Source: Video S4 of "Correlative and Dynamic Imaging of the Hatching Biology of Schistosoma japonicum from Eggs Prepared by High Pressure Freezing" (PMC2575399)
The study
The authors combine live video, electron microscopy and lectin labelling to study how eggs of the blood fluke S. japonicum (Anhui, China origin) hatch. Each mature egg holds a ciliated larva (miracidium) inside extra-embryonic envelopes, the outermost called the outer envelope, beneath a hard shell. Eggs came from livers of infected mice and were kept in PBS at 4°C for 2 days.

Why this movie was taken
It is one of four videos of hatching behaviour. Eggs were moved to aged distilled water and filmed in real time at 100× with a colour camera on an inverted light microscope. No stain or fluorescent marker is mentioned. It is a single panel showing an egg whose shell has already cracked, with its miracidium; empty shells lie in the background. No clock or scale bar is visible in the frames supplied, and the frame interval and duration are not stated.

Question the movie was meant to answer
After the shell has cracked, how do the miracidium, the outer envelope and the shell behave relative to one another over time?

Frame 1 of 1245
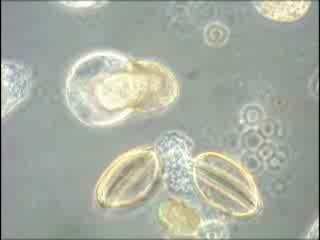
The schistosome egg is a dormancy capsule: a ciliated miracidium lies inside thin cellular envelopes, all confined by a stiff shell of cross-linked protein. In work on schistosomes generally, the salt concentration of host fluids keeps hatching suppressed, and dilution in fresh water releases it. Water enters, the larva becomes active and the shell splits, freeing a swimmer that must find a snail within hours. Here the move from PBS to aged water supplies that dilution, and the movie asks how larva, outer envelope and shell part company after the crack.

This egg is caught midway. The shell has opened at one side, and a clear, thin-walled sac, most likely the outer envelope, balloons out through the gap while still seated in the shell. Its smooth, rounded, taut outline suggests fluid pressure inside, probably from osmotic water uptake, and an envelope that is still largely sealed. The miracidium straddles the opening, its leading half in the sac and the rest in the shell, so it has left part of its shell but not its envelope. The empty shells nearby keep their form, showing how rigid the shell is. One frame cannot show whether the larva is moving or its cilia are beating.

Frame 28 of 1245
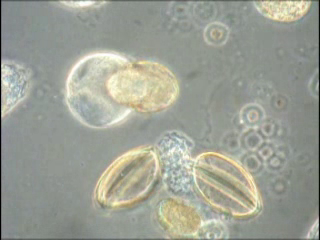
The miracidium is alive and motile: it draws back into the shell while its envelope stays put. Its leading end withdraws steadily from the sac, and its rear now fills the shell cavity where a gap showed before. A smooth shift in this direction, with the shell and its neighbours still, points to the larva's own body-wall muscles shortening and widening it, perhaps with some backward gliding on its cilia. Neither beating cilia nor muscle can be resolved here. At ordinary video rate this would take about a second, which suits muscle.

The sac keeps its diameter and taut outline as the larva retreats, so the larva is not what holds it open. That strengthens the case for fluid pressure, with fluid moving around the body as it withdraws. A pale, branching line now runs from the sac wall toward the larva, probably a fold or inner membrane. The larva therefore moves freely inside the envelope, and retreat shows that exit is not a one-way push.

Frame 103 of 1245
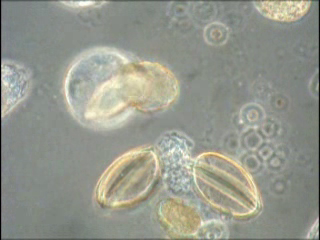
The miracidium reverses and drives back into the sac, so it is probing repeatedly inside its envelope. It first stays contracted in the shell, broad and blunt-fronted. Its front then bulges out, and in the last dozen frames it lunges forward as a narrow, tapered body bent toward one side of the sac. Broad-to-slender reshaping fits circular muscles squeezing the body longer after longitudinal muscles had shortened it; both layers are known from the miracidial body wall of S. mansoni [PMC11349301]. Cilia may add thrust, but they are not resolved. The leading tip is pointed and bright. It could be the apical papilla on a stretched front, but miracidia usually taper toward the rear, so this view does not tell which end is anterior.

The envelope still holds: it stays round and near the same size, with no visible tear or collapse as the body enters. Fluid can probably move past the larva into the space it vacates in the shell. The pale line I called a fold or membrane became a rounded outline that shrank and then was lost from view, so it more likely bounds a mobile vesicle or soft material stirred by the larva.

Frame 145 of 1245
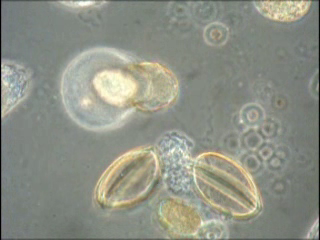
The miracidium has now pulled its whole body out of the shell, yet it is still shut inside its envelope. Just after the lunge, its rear clears the opening and it lies curled against the sac wall, leaving the shell cavity pale. Freed from that narrow gap, it turns and shifts around the sac every few frames, at times back toward the opening. Its outline changes from tapered to nearly round, then to a small, bright oval, which fits a contracted larva seen partly end-on as it tumbles. Cilia probably drive the turning while muscle changes its shape, but neither is resolved.

The envelope stays smooth and unbroken, and its outline creeps slightly outward. Continued water uptake could do this, as could the larva's added volume. Curved lines at the shell mouth are probably envelope folds, suggesting that the sac still extends into the shell. A small bright spot beside the larva at the end may be shed material or part of its body; one view cannot decide. Escape from the shell and escape from the envelope are therefore separate steps.

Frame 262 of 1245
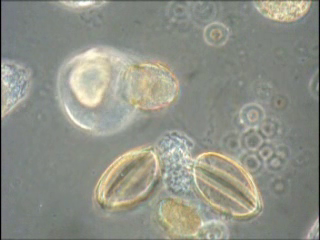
The miracidium keeps patrolling its closed envelope and makes a first brief push against the wall. It tumbles from beside the shell mouth around the sac; near frame 208 its broad end, tipped by a small bright knob, presses the lower wall beside the shell, then leaves by about frame 220. It returns to the mouth and finally turns into the part of the sac farthest from the shell. Its outline alternates between compact oval, broad round and blunt taper, fitting muscular shape changes plus rotation; cilia probably propel it but remain unresolved.

The envelope stays intact but grows, by roughly 5 to 8% in diameter. The larva was already wholly inside, so its added volume no longer explains this; water uptake, or fluid shifting from the shell, fits better. A sharp bright arc appears along the wall opposite the shell and later lies lower on the sac. It could be a fold, a stretched patch or an inner layer lifting away, but no gap is visible.

Granular and rounded material remains in the shell, probably residual envelope or vesicle contents. The bright spot reappears at the sac wall, well apart from the larva, which favours loose material over a body part.

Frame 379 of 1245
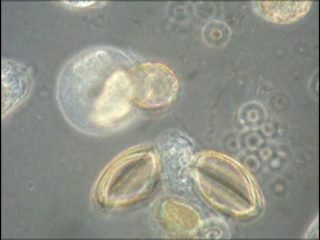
The miracidium goes back into its shell and then comes out again, so even complete exit from the shell is reversible while the envelope stays closed. It first reaches the shell mouth with its tapered end facing the sac; if that is the anterior, it backs in. Wedged in the opening, it shortens, stretches forward as a long cone, then blunts into an hourglass pinched at the rim. This fits alternating longitudinal and circular muscle contraction against a rigid shell and a soft body. By the end it is free again, lying beside the mouth.

The envelope shows no tear and no clear further growth, so swelling has slowed or paused.

The bright arc shifts around the wall alongside a rounded outline, so it is more likely the edge of a mobile vesicle pressed against the wall than the stretched patch I suggested. A granular sphere, then a granular mass elsewhere along the wall, suggest vesicle contents stirred or displaced by the larva.

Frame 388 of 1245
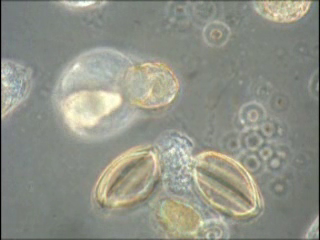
The miracidium now pushes against its envelope from within, and the wall gives without visibly tearing. The larva leaves the shell mouth, folds at mid-body, then straightens and swings its broad end into the wall away from the shell, leaving its narrow end toward the opening. The bend comes and goes within a few frames, which fits longitudinal muscles shortening one side of the body and then relaxing; cilia may help turn it.

The envelope bulges slightly where the broad end presses, and its outline blurs there. Local stretching fits better than swelling all round, although a wall tilting out of focus would also blur. Recoil when the larva moves off would show that the wall is elastic.

The granular mass on the opposite wall flattens into a thin bright rim, probably as displaced fluid shifts soft vesicle material.

The broad end also met the wall in the earlier push, and miracidia often taper toward the rear, so the broad end is probably anterior.

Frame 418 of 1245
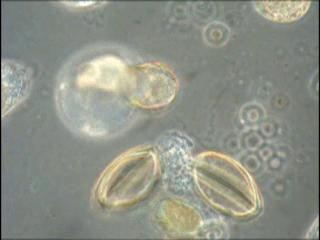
The miracidium presses harder before it lets go, and the envelope springs back. Over the first six frames its broad end, with a small bright fringe at the wall, drives the envelope into a blunt corner that reaches about a fifth of the sac's radius beyond the resting outline. The larva then rounds up and leaves the wall, and by about frame 400 that side is round again. This quick recoil supports an elastic, pressurised wall rather than one weakened at that spot. The sac shows no consistent growth and no visible tear.

The larva first shortens to a near-circle, turns partly out of focus by the mouth, then returns as a compact, bright oval deeper in the sac. It finally stretches into an arched body with one end at the opening. The quick rounding probably combines longitudinal muscle contraction with an end-on view as it tumbles.

A darker, rounded body stays beside the larva through several positions. It could be a vesicle carried along, but moving with the larva also fits part of its own body, perhaps one end, tilted out of focus. Bright material still shifts along the wall, probably stirred by these turns.

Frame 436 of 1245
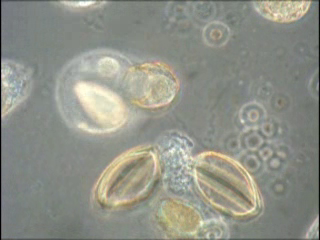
The miracidium pushes against the envelope beside the shell rim, then tumbles away. It swings across the shell mouth and presses its broad end into the angle between sac and shell. The sac flattens below and bulges on the side away from the shell by about a tenth of its radius. Pressure spread through enclosed fluid could produce such a bulge far from the larva. The sac is round again by the end, with no visible tear, so the wall recoils once more.

The larva meanwhile rounds up, rolls out of focus, crosses to the far side as a compact disc, then reappears as a teardrop with its broad end against the wall. Shape switching this quick fits a tapered body seen alternately end-on and side-on, with muscular shortening probably adding to it.

A pale, granular sphere emerges beside the shell mouth and stays there while the larva crosses the sac, so it is separate from the body and most likely a vesicle. A second, lens-shaped body along the opposite wall thins to a bright rim where the broad end presses, showing that it is soft.

Outside, a streak blurred within one frame is probably a hatched miracidium swimming past, far faster than the larva still confined here.

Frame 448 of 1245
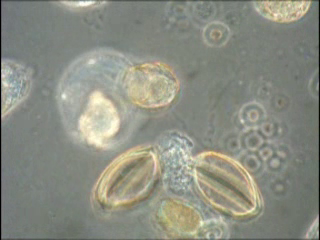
The miracidium makes its strongest push yet against the envelope from within. It bends at mid-body, swings its broad end away from the shell, then shortens into a plump body with a blunt knob pressed into the wall. The knob could be the apical papilla, which would support the broad end leading. Longitudinal muscle probably drives the bend and shortening, with cilia perhaps adding thrust.

The envelope bulges well beyond its earlier rounded outline at that spot, while the opposite wall stays round. A faint margin still curves beside the larva, and the sac has not collapsed, so local stretching fits best. The wall is too blurred at the tip to exclude a small tear. Fine folds now fan from the shell mouth, perhaps because the push pulls the envelope taut.

The granular sphere slides to the shell mouth and is lost there, and the bright rim fades from the wall. Displaced fluid probably moves this soft material, although shifts in focus could also hide it.

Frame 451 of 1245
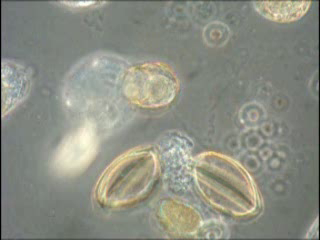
The miracidium breaks out of its envelope at the spot it was pressing. Within three frames most of its body lies in open water, broad end leading, with the narrow rear still overlapping the sac margin. The blunt knob therefore was probably the leading apical end.

After several pushes from which the wall recoiled, the exit is abrupt, which fits a stretched wall failing locally rather than gradually dissolving. Weakening by larval gland secretions could have helped, but nothing here shows it. The tear itself is hidden by the blurred larva.

The envelope's far side draws inward by roughly a seventh of its radius in the same three frames, and its crisp, round lower margin is lost, as expected if pressurised fluid escapes through the breach and the stretched wall recoils. That outflow may help expel the larva, with cilia and muscle adding thrust. Some granular and rounded material stays behind in the sac near the exit, and the shell does not move, so the final barrier was the envelope.

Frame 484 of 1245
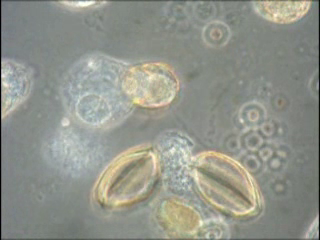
The miracidium swims clear, while its torn envelope stays on the shell and releases some of its contents. Within six frames the larva has pulled away and blurred to a round ghost, so it has left the focal plane, perhaps with its body end-on; by frame 462 it has left the view. Escape is therefore far faster than the confinement before it, as expected of a ciliated swimmer freed from its enclosure.

A pale granular cloud remains just outside the exit, then drifts outward, broadens and sharpens. It is probably envelope or vesicle material carried out by escaping fluid or the larva's wake; its sharpening may only mean it is settling into focus. A small bright droplet passes slowly from the sac edge into the water beside it, supporting an open breach.

After its sudden shrinkage the envelope stays rounded and nearly constant in width, and still holds a spherical, granular vesicle near the exit, so it slackens rather than collapsing. More rounded bodies remain in the unmoved shell.

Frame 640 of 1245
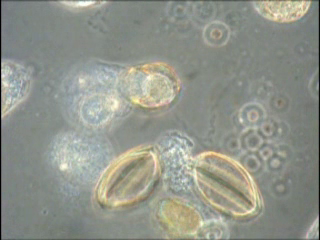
With the larva gone, the envelope behaves as a passive, open bag: it slackens slowly, and soft contents still pass from shell to sac. A small granular sphere has sat at the shell mouth since the escape and is probably the one that slid in there just before it. It now creeps out, comes free with a bright rim by about frame 565, and rests against the large vesicle near the exit by about frame 590. This is far slower than the larva's lunges, so passive transport probably carries it. Residual outflow toward the breach could do so, but a free particle in open water well away from the egg drifts in a similar direction, so slow bulk drift or settling is as likely. A larger granular sphere stays in the shell.

The sac's outer margin sinks a little and fades, which fluid loss could explain, though defocus may contribute. The large vesicle keeps its size. The envelope remains anchored to the unmoved shell.

Outside, the droplet creeps across the granular cloud, which stays compact and rounded instead of dispersing. I treated it as loose material; it now looks more like a cohesive gel or a thin-walled vesicle, with a faint curved edge on one side.

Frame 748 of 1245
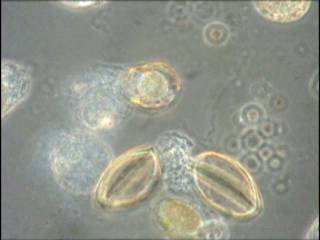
The soft contents of the abandoned envelope keep creeping toward the breach, with no larva left to push them. The small granular sphere that came to rest against the large vesicle now slides around that vesicle's edge, away from the shell. The larger sphere inside the shell shifts slightly toward the mouth. Weak residual outflow could cause this. However, a free particle in the water outside also drifts in much the same direction as the small sphere, at about half its speed, so slow bulk drift or settling may explain much of its motion.

The body outside gains a continuous, rounded margin with little change in size, so it is more likely a thin-walled vesicle full of granules than the loose cloud or gel I considered. The droplet at its side changes from a bright point to a broader, paler ring. Osmotic swelling in dilute water could do this, but so could a shift in focus.

The large vesicle loses contrast and its edge softens, without clear shrinkage. The sac's outer margin is now hard to follow, which fits continued slackening or defocus, while the shell stays rigid.

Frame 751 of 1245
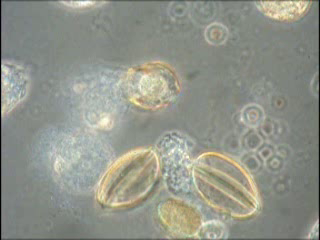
The spent egg does not visibly change here. The focal plane shifts within three frames, altering the empty shells, the neighbouring rounded bodies and the abandoned envelope together, while each stays in place. No part of the hatching system would change across unconnected objects at once, so this is not further swelling, leakage or collapse.

The shift does test earlier readings. The large vesicle in the sac and the vesicle outside both lose edge definition without clearly shrinking or dispersing, and the ring-like bodies on the outer vesicle change brightness and apparent size with focus alone. That weakens my suggestion that the droplet swelled osmotically, and my use of the fading sac margin as evidence of slackening.

The shell still holds its granular sphere, and the envelope material remains attached at its mouth. The two empty shells now show sharper lengthwise bands, probably creases or split edges in a wall that is stiff but can fold.

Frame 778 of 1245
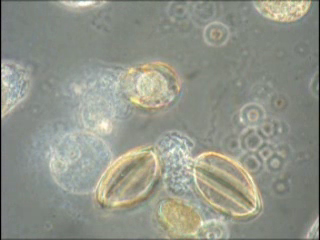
The spent egg stays essentially unchanged. A further focus change, mostly complete by about frame 765, brings out structures that were already there. The vesicle outside now shows a thin, continuous, nearly circular margin enclosing fine granules, with two ring-like bodies within or against it. It therefore kept, or resealed, a boundary after leaving the sac, and has not visibly burst in dilute water. Its roundness suggests internal fluid pressure, perhaps from osmotic water uptake, but no growth is visible here.

A hazy patch remains beyond that margin, so my either/or choice between loose cloud and vesicle was too simple: both are probably present, although some haze could be out-of-focus material.

The sac also looks better defined, with fine curved folds near the shell mouth and a rounded vesicle beside the bright body. Its wall persists as slack, anchored membrane, so its earlier fading did not mean that it was dissolving. The granular sphere stays in the shell, showing that hatching does not empty the egg completely.

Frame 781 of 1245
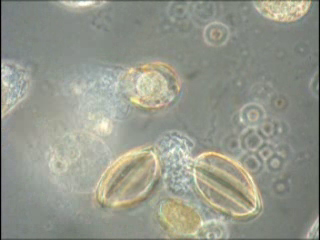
The spent egg itself probably does not change here; a hatched miracidium is most likely swimming past the outer vesicle, above or below the focal plane. Within three frames a broad, soft-edged haze spreads over this vesicle, the adjoining edge of the sac and the open water beside them. The shells and the granular sphere inside the hatched egg stay equally sharp, so this is local and not another focus shift. The speed suits a ciliated swimmer, like the streak seen earlier, but no body outline or cilia can be made out.

The vesicle's margin fades, yet its remaining arcs and its two ring-like bodies hold their positions, with no visible shrinkage or outward flow. Veiling by an overlying body therefore fits better than bursting. Sudden rupture in dilute water, releasing granules as haze, remains possible. If the same round margin returns once the haze clears, the vesicle was intact throughout; lasting loss would favour rupture.

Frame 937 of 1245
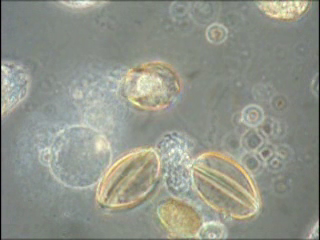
The vesicle outside the sac was intact throughout: the haze is gone within three frames, by frame 784, and the same near-circular margin is there at its earlier size. So brief an episode favours veiling by a passing body, probably a swimming miracidium, over rupture. The vesicle then holds its diameter within about 2%, so any osmotic water uptake is too small to see.

Soft material around it continues to creep. The larger ring-like body slides slowly outward across the margin and ends just outside, without breaking it. It therefore more likely lies on or above the vesicle than within it, although extrusion followed by resealing is possible. The bright body is the small sphere that earlier left the shell mouth and slid around the large vesicle; it now drifts from the edge of the sac until it overlaps the outer vesicle, again without denting the margin, so it too probably lies at another depth. Weak currents or settling could drive both. Granules become more obvious along the vesicle's inner edge, but a late focus shift limits that reading.

The shell still holds its granular sphere.

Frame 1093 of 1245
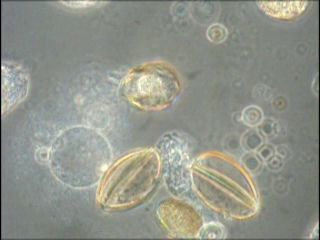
The vesicle outside the sac remains sealed and stable long after the larva has gone, while loose material around it settles or drifts. Its margin stays round and its diameter does not measurably change, so osmotic uptake is balanced or negligible. Granular clumps keep their places along its inner edge, suggesting that they adhere to the wall rather than float freely.

The bright body, the sphere that came from the shell, moves across the vesicle's outline and then curves with its margin, steadily at first and then slowing where the vesicle meets the empty shell. It sharpens along the way. This fits a small body sliding over the vesicle's domed surface and slowing beside the shell; travel inside along the wall is also possible. The vesicle does not dent, so the body presses only weakly. Settling and a weak current both remain possible, although neighbouring bodies hardly travel with it.

The larger ring-like body edges slightly farther out. The torn sac stays attached to its shell, with folds at the mouth and the granular sphere still inside.

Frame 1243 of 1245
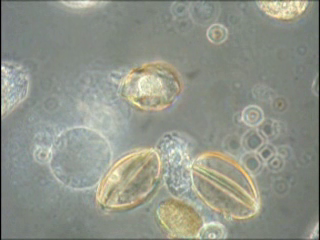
The outer vesicle stays sealed and the torn envelope stays anchored, so the spent egg ends the movie as stable, passive remains. The vesicle keeps its diameter and round margin, with granules still along its inner edge and the larger ring-like body beside it, so no osmotic swelling is visible.

The small bright body that came from the shell does not stop at the junction. It fades there, crosses the outlines of vesicle and empty shell, and reappears as a small ring over the shell, now creeping slowly. Neither boundary deforms, so it probably drifts above or below both; travel inside the vesicle now looks unlikely. Weak flow and settling remain equally plausible. Softening of the material in the sac at the end is probably a focus change.

The granular sphere remains in the hatched shell. Overall, this larva left and re-entered its shell freely; the intact envelope confined it until it abruptly gave way.

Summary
A schistosome egg holds its miracidium behind two barriers: a stiff shell and a soft envelope. In other work, dilution of host salts activates the larva and lets water into the egg. Here the shell was already cracked, and a taut sac, most likely the outer envelope, bulged through the gap with the larva half inside it (frame 1). The larva withdrew (by 28), lunged back (by 103) and left the shell completely (by 145), yet stayed confined. It tumbled and reshaped itself, probably using muscle and cilia, while the sac widened by roughly 15% in all (about 100–360). It re-entered the shell and left again (262–379). Its broad end pressed the wall near 208, at 388–394, at 421 and at 445–448; the wall recoiled after the first three pushes and gave way at the last (448–451). The sac shrank by about a seventh at once, the larva was gone by 462, and the slack sac stayed attached to the unmoved shell. A granule-filled vesicle left outside kept its round margin to 1243. No frame interval is given, but the captioned time of an event in sister movie S3 suggests about 25–30 frames per second, so the final failure probably took about a tenth of a second.

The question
This movie answers the question clearly for this one egg, but only in part for the mechanism. The shell stayed rigid and in place, and the larva passed through its opening in both directions (28, 103, 145, 262–379). The envelope remained seated in the shell, enlarged, confined the larva and deformed elastically (388–400, 421–436), until it failed abruptly where the larva pressed (448–451). Its immediate shrinkage supports a wall stretched by internal pressure. The larva then swam off, leaving shell and slack envelope joined (484–1243). The envelope was therefore the last barrier; sister movie S1 likewise shows a larva held in a swollen envelope after its shell had split. This movie does not show how the shell cracked, the tear itself, or whether fluid pressure, larval force or secretions weakened the wall.

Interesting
1. The envelope recoiled from three pushes, then failed within about three frames. Failure may need a threshold of stretch, reached as the sac swelled and the larva pushed harder, or local weakening by larval secretions. I am confident of the abruptness, not the cause. Varying osmolarity, or blocking secretion or muscle, while measuring sac diameter and time to rupture would help separate these.

2. The vesicle outside kept its diameter within about 2% (778–1237) in dilute water. Its membrane may be poorly permeable, or it may have equilibrated already. A similar round, granular vesicle appears beside the larva inside the envelope in sister movie S1 and outlasts hatching there, which supports an origin inside the envelope. I am fairly sure of the stability, less so of the origin. Osmotic shifts, membrane dyes and electron microscopy could test both.

3. One small granular sphere moved from the shell mouth, around the large vesicle, past the outer vesicle and on over an empty shell after the larva left (about 540–1243), while a larger one stayed in the hatched shell. Residual outflow could have started this, but an unattached particle in open water drifted in a similar direction (484–760), so bulk drift or settling may explain much of it. I am fairly sure of the movement, unsure of cause and identity. Tracer beads would test flow, and lectin labelling would test content.

